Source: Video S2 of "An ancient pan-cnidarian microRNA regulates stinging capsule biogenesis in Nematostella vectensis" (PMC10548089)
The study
The authors inject Nematostella zygotes with antisense morpholinos (MO) to test what the microRNA miR-2022, and Hyl1b (Hyl1Lb), a microRNA biogenesis factor known to be expressed in stinging cells (cnidocytes), do in these cells.

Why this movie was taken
It is a paralysis assay. Four-day-old planula larvae, injected with control MO or translation-blocking Hyl1b MO, share wells with nauplii of the brine shrimp Artemia. Planulae this young cannot feed on Artemia, so the assay tests defence. Six round wells are shown: top row control MO, bottom row Hyl1b MO, three wells each. The methods give about 20 planulae and 8-10 Artemia per well, in 0.5 mL medium in 24-well plates. Wells were documented at time 0 and 5.5 h; the movie is probably the 5.5 h point, but no clock or scale bar is printed. No fluorescent marker is visible. Individual animals are not labelled by type. Red circles in the late frames are added annotations, presumably marking Artemia scored as paralysed.

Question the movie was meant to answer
Does the swimming of Artemia differ between wells with control and Hyl1b MO planulae, and if so how?

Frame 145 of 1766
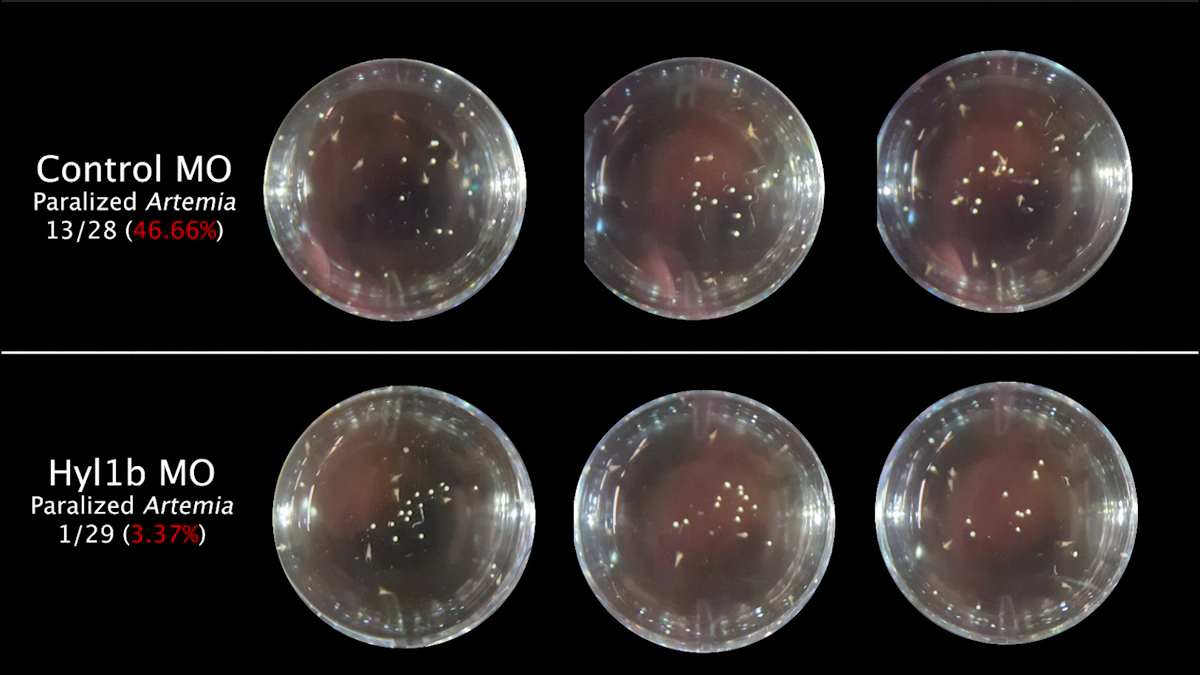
Two animals share each well: Nematostella planulae, probably the compact round bodies, and Artemia nauplii, probably the larger tapered ones. A title card puts them 5.5 h into co-incubation, so stings may lie well in the past. In earlier work, 4-day planulae paralysed or killed 3 of 8 nauplii within 10 minutes and left discharged nematocysts in their cuticle [PMC5832418]. A nauplius swims by beating its antennae, so its movement reads out working nerve and muscle. Planulae are slower, ciliated swimmers, and their ectoderm carries cnidocytes. Since planulae this young cannot eat Artemia, a paralysed nauplius would reflect defensive stinging, although toxins from ectodermal gland cells could contribute.

Hyl1b helps produce microRNAs, including, presumably, miR-2022. Blocking its translation should leave microRNA targets poorly regulated while cnidocytes build their capsules, so the assay asks whether the resulting larvae still sting effectively. Hyl1Lb is reported to be specific to stinging cells [PMC9098223], which makes a general developmental delay less likely but does not exclude it.

Both groups contain intact-looking planulae and nauplii, with many planulae loosely clustered away from the wall, so the knockdown larvae have survived and encounters are possible in both. The authors' printed score is 13 of 28 nauplii paralysed with controls against 1 of 29 with Hyl1b MO. One still cannot confirm that: a paralysed nauplius and a swimming one look alike until we see which ones move.

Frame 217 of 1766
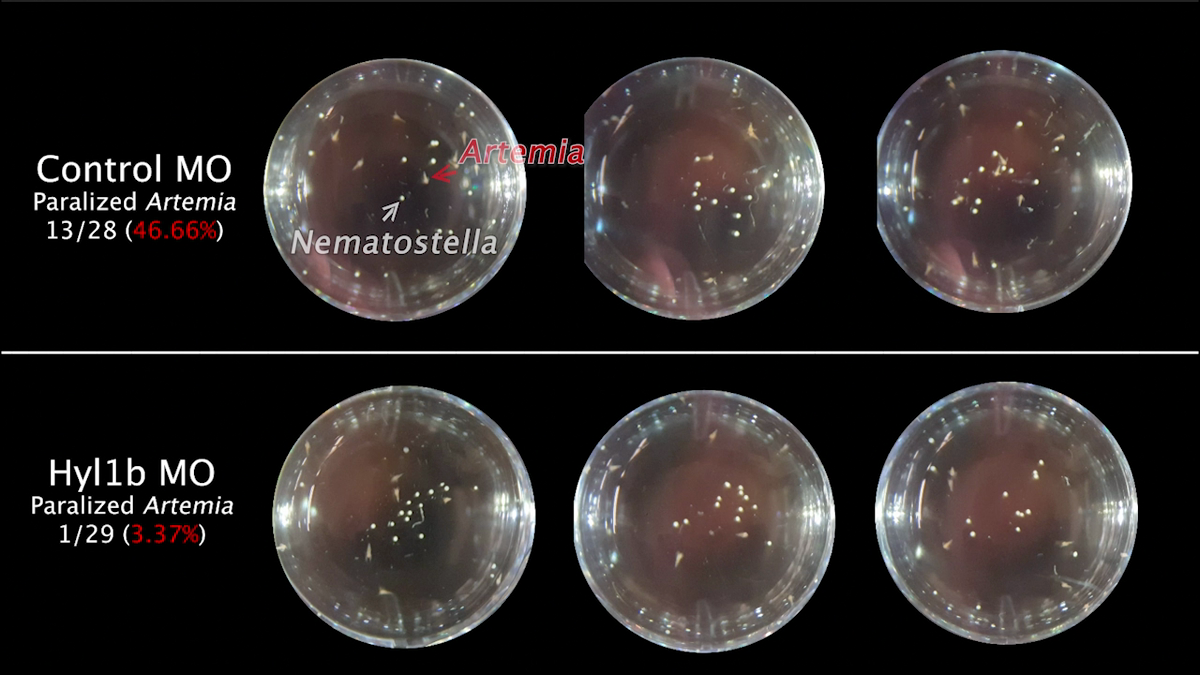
Neither species visibly moves over this interval, and that is almost certainly a held video frame rather than biology. Every nauplius keeps its place and posture, including those beside Hyl1b MO larvae, where the authors score only one of 29 as paralysed. Unparalysed nauplii normally row almost continuously with their antennae, and planulae glide on cilia, so venom could not plausibly halt both species in all six wells together. This stillness should not be counted as paralysis.

The authors' labels do settle the identities: the compact round body is *Nematostella* and the larger tapered one is *Artemia*, as the earlier note inferred. In the labelled control well the two indicated animals lie near each other without touching. Nematocyst discharge normally needs contact, so this proximity shows an opportunity to sting, not a sting. The difference in defence between the groups remains untested by anything seen so far.

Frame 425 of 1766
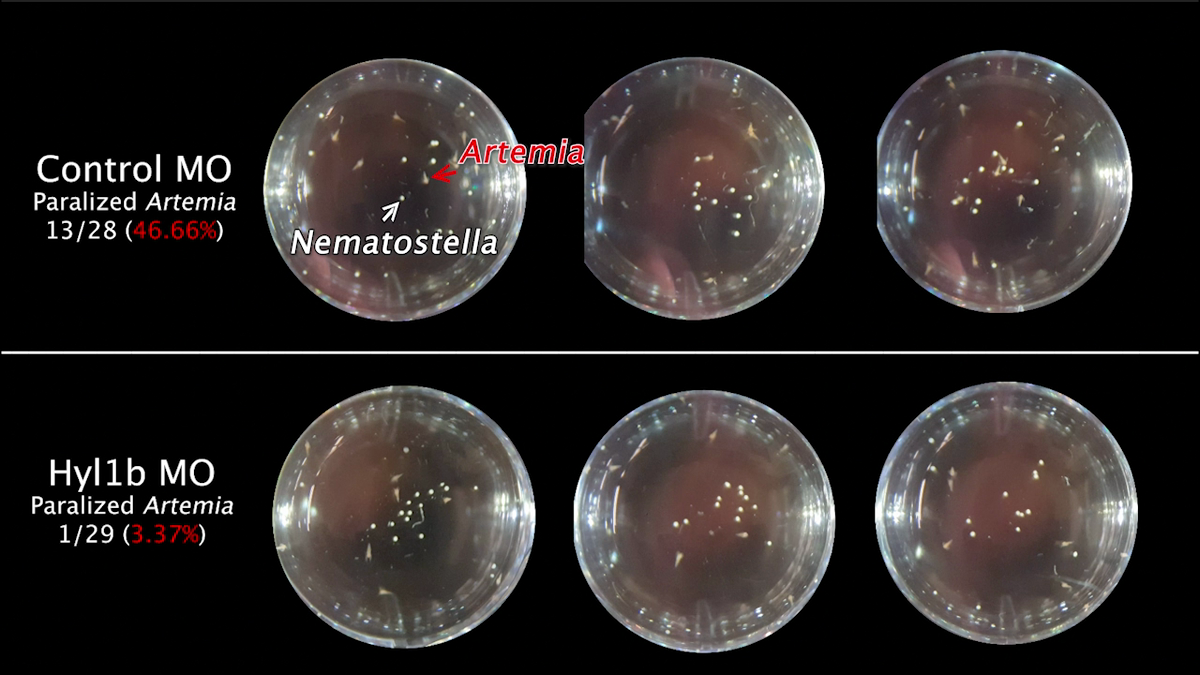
Neither the planulae nor the nauplii change position or posture in any of the six wells, so this is still the held frame and it says nothing about who is paralysed. Even the nauplii with Hyl1b MO larvae, of which the authors score 28 of 29 as unaffected, stay fixed. A living planula also normally drifts or turns on its cilia over such a stretch, and none does. The labelled planula and nauplius in the control well keep the same gap between them, so no contact or sting is seen.

The test of stinging will come when swimming resumes. A nauplius whose nerve or muscle has been disabled by venom should stay put or only twitch while its neighbours row around the well. If Hyl1b is needed for effective cnidocytes, such animals should be common with control planulae and rare with knockdown planulae.

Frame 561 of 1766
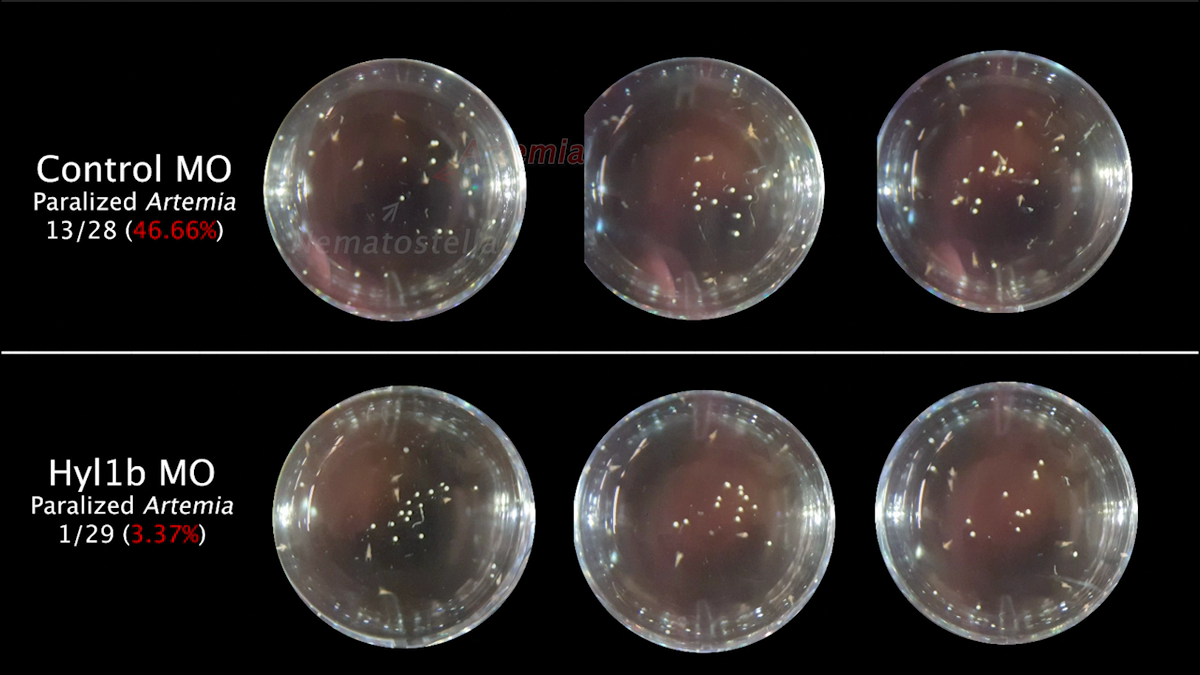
Neither the nauplii nor the planulae have moved in any well, so the image is still held and tells us nothing new about stinging or paralysis. Only the authors' species labels fade, and the nauplius and planula they marked in the control well keep the same gap between them, with no contact. The nauplii beside Hyl1b MO planulae are just as fixed, though the authors score nearly all of them as unaffected, so this stillness still cannot be read as an effect of venom.

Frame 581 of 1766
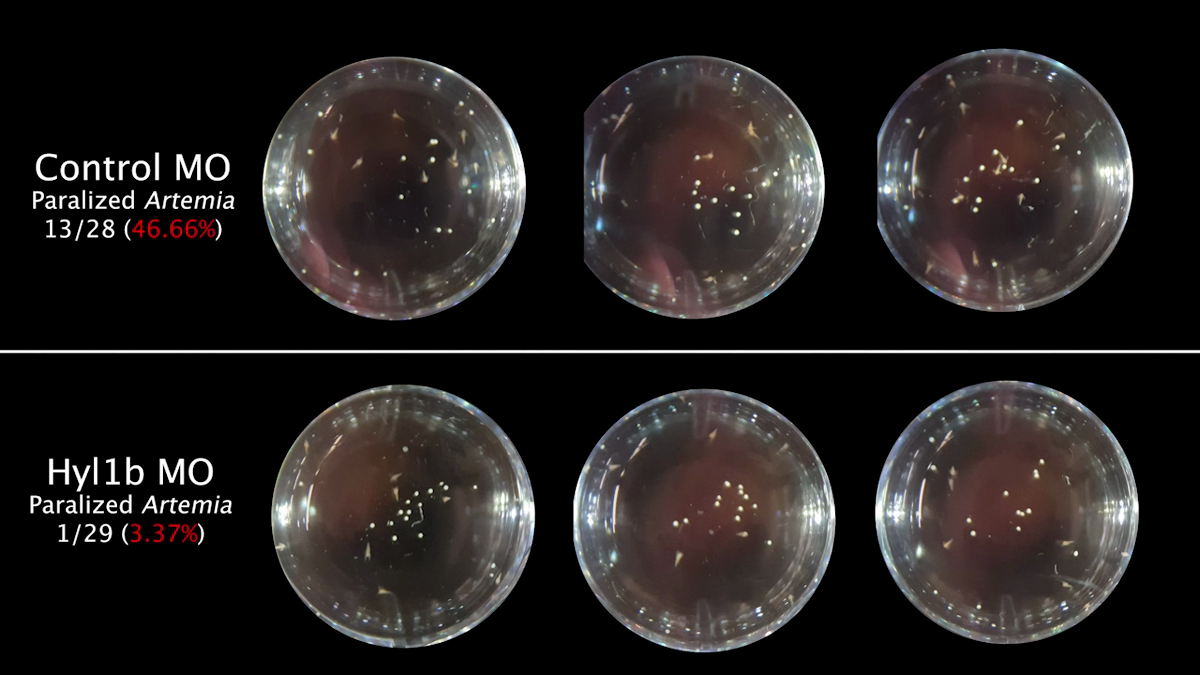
The nauplii and planulae hold the same arrangement in all six wells after the labels have gone and the picture returns from a brief blank. Freely swimming nauplii would have scattered over any real gap, so the animals have probably been given no extra time together. This looks like the same moment of the assay shown again, perhaps as the starting point for playback. No nauplius has yet shown that it can or cannot row, and no contact with a planula has been made or broken.

These positions are still a useful reference. A nauplius that stays here once others leave would be a candidate for venom paralysis, although resting or dying for another reason could look the same. The control and Hyl1b MO wells therefore remain indistinguishable in stinging effect, apart from the authors' printed score.

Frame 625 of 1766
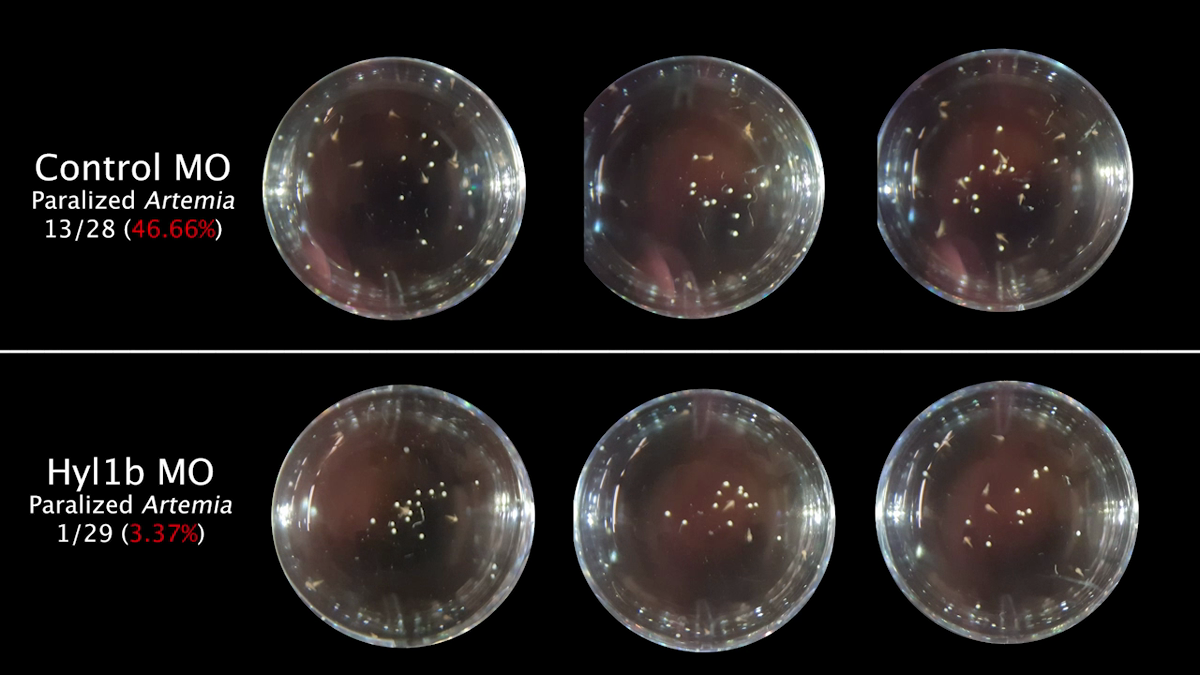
Nauplii beside Hyl1b MO planulae are rowing, so their nerve and antennal muscle work, which supports the earlier reading of the stillness as a held frame. In the first knockdown well, two nauplii just outside the planula cluster travel in among the larvae, while others cross open water near the wall. Nauplii in the other two knockdown wells also change position. In the control wells several nauplii barely leave their places, including one beside the planula cluster in the middle well, although others do move. These still animals are candidates for venom paralysis, but the interval is too short to exclude rest.

The two entering nauplii overlap or touch knockdown planulae by the end, so lack of encounter cannot explain all of their escape. If contact is real, weak cnidocyte discharge or venom delivery could spare them. However, neither discharge nor its failure is visible, and paralysis may take longer.

Ciliary swimming works in both groups. Many planulae sit almost still, but others glide along smooth arcs, the fastest covering roughly four or five of their own diameters, in control and knockdown wells alike. Planulae can therefore bring about encounters themselves, and knockdown has not stopped their cilia.

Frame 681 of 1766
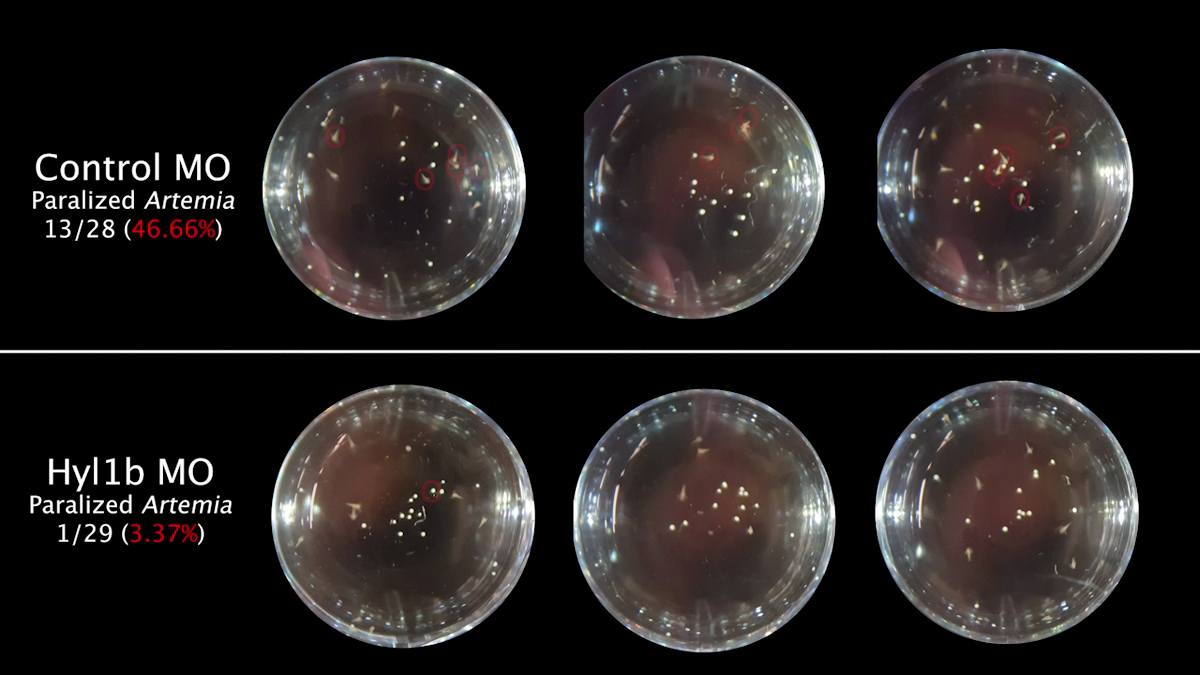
Nauplii that moved in among the Hyl1b MO planulae have now rowed out again, so this close encounter did not quickly disable their antennal muscles. In the first knockdown well, the two leave the cluster on opposite sides and keep swimming. If they touched the larvae, too few nematocysts fired or too little venom was delivered to stop them; overlap seen from above does not prove contact.

In the control wells, several nauplii hold their places while a wall-side neighbour in the first well swims on. The authors now circle at least eight control animals, including the stationary one beside the middle well's planulae, which strengthens the case for paralysis over brief rest. Some lie away from planulae, so they may have been stung earlier; no sting is visible.

The one knockdown circle surrounds what looks more like a planula than a nauplius, so I cannot verify that score. The contrast fits weakened cnidocyte defence, though delayed development remains possible.

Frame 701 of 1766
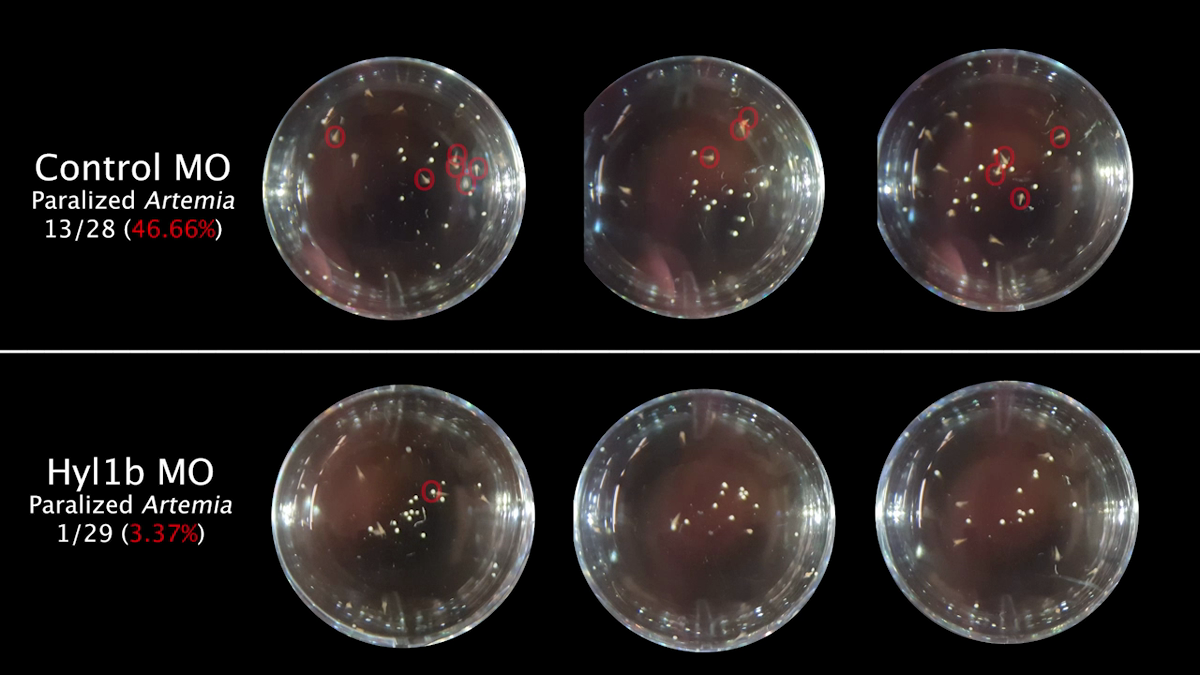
A nauplius in the first Hyl1b MO well runs head-on into planulae. It rows in from the wall side to an outlying group, passes one larva that moves aside, and by the end its broad front end lies against the single planula inside the knockdown circle. Its antennae were still driving it forward on approach, so it was not paralysed when it arrived. Body contact is likely but cannot be proved from above, and no discharge can be seen. In the second knockdown well another nauplius also reaches an outlying planula, while others row freely.

Venom paralysis is the best explanation for the circled nauplii in the control wells, which keep their places while free neighbours row. In the first well a swimmer turns and heads back toward a circled animal that does not drift with it, so the water is not simply carrying everything along. The circles now number 13 across the three wells, matching the printed score. I cannot verify every one: another swimmer rows toward the circled group near the wall and becomes hard to separate from it.

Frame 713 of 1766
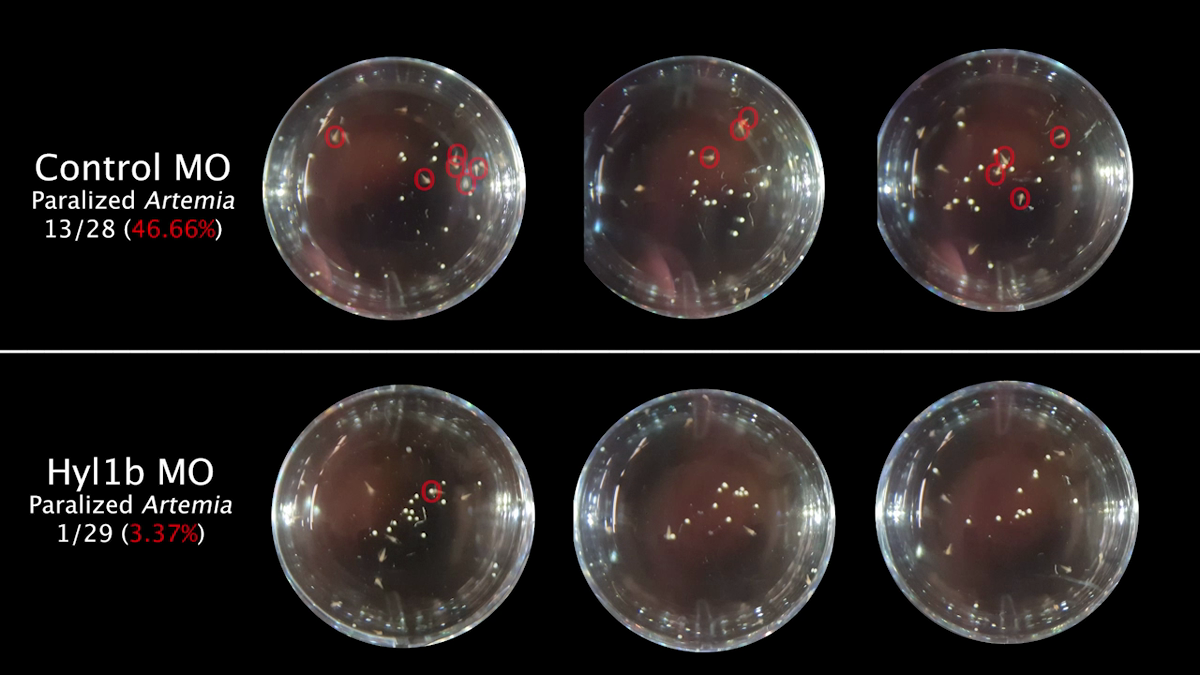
A nauplius that rowed up to the circled Hyl1b MO planula has stopped advancing. Its front end stays against the larva and its body only rocks, while a neighbour between them and the wall keeps rowing and turning. This is what a sting that tethers or begins to disable a nauplius should look like, so the authors' single knockdown score probably refers to this pair. Tethering by fired tubules and early paralysis cannot be told apart here, and the discharge itself is not visible.

Contact does not always end this way. In the second knockdown well a nauplius overlaps an outlying planula, but its body keeps shifting past the larva.

In the first control well a free swimmer rows steadily up to a circled nauplius until the two overlap, while the circled animal keeps its place and orientation. A healthy resting nauplius would probably kick when its water was disturbed this closely, which favours neuromuscular paralysis over rest. The swimmer also shows that antennal rowing still works in this well, so the water itself is not stopping the animals. One uncircled control nauplius near the upper wall also barely travels, so brief stillness alone is not enough to score paralysis.

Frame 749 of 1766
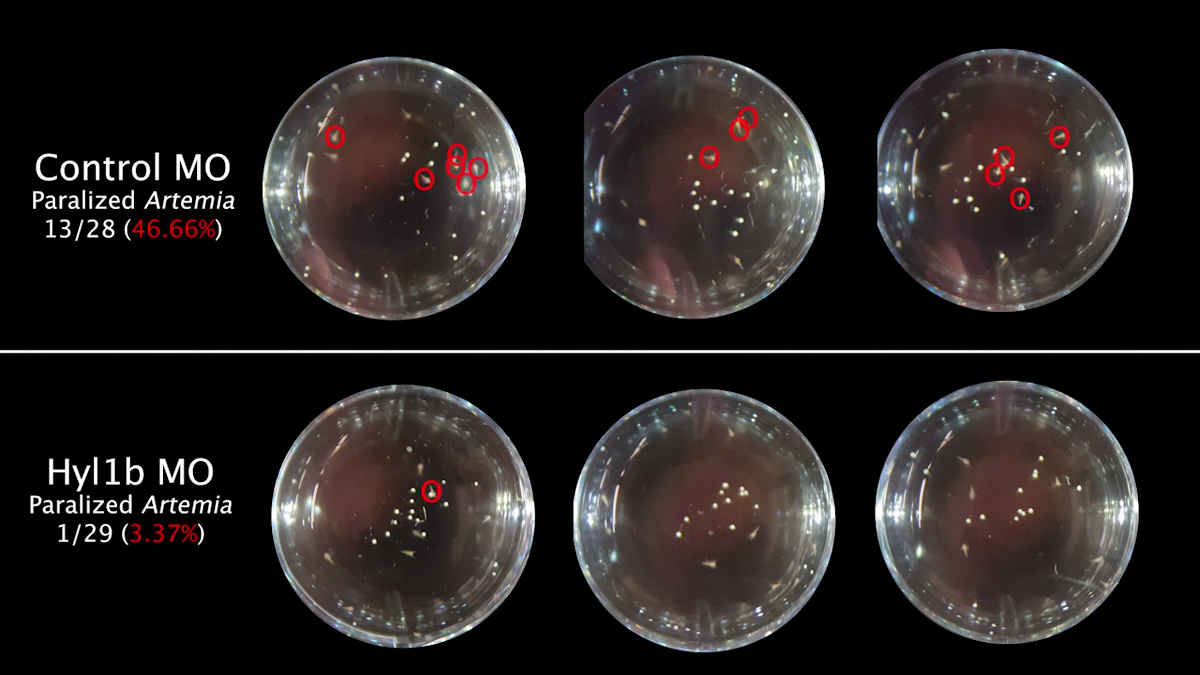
The nauplius at the circled Hyl1b MO planula does not get away. With its front end fixed on the larva it swings its tail round by roughly 100°, comes to overlap the planula, and then hardly moves. Pivoting about one anchored point fits tethering by nematocyst tubules; the later stillness fits venom taking effect, although antennae this small could still be twitching. Either way, this knockdown larva apparently stings, which suggests weakened rather than abolished defence.

In the second knockdown well the outcome is opposite: a nauplius that had been pressed against an outlying planula slides past it and rows off into open water. Similar-looking contacts therefore end in capture or in escape. Others keep swimming, including one heading inward from the wall in the third well.

The circled control nauplii keep their places while neighbours row. In the third well, all four circled animals, including the two overlapping or beside planulae, hold place and orientation as an uncircled nauplius loops around a planula lower in the same well and finishes beside it. It still rows on arrival, so no loss of swimming can be claimed. Another uncircled nauplius there hardly travels, so the printed score presumably relied on more than stillness.

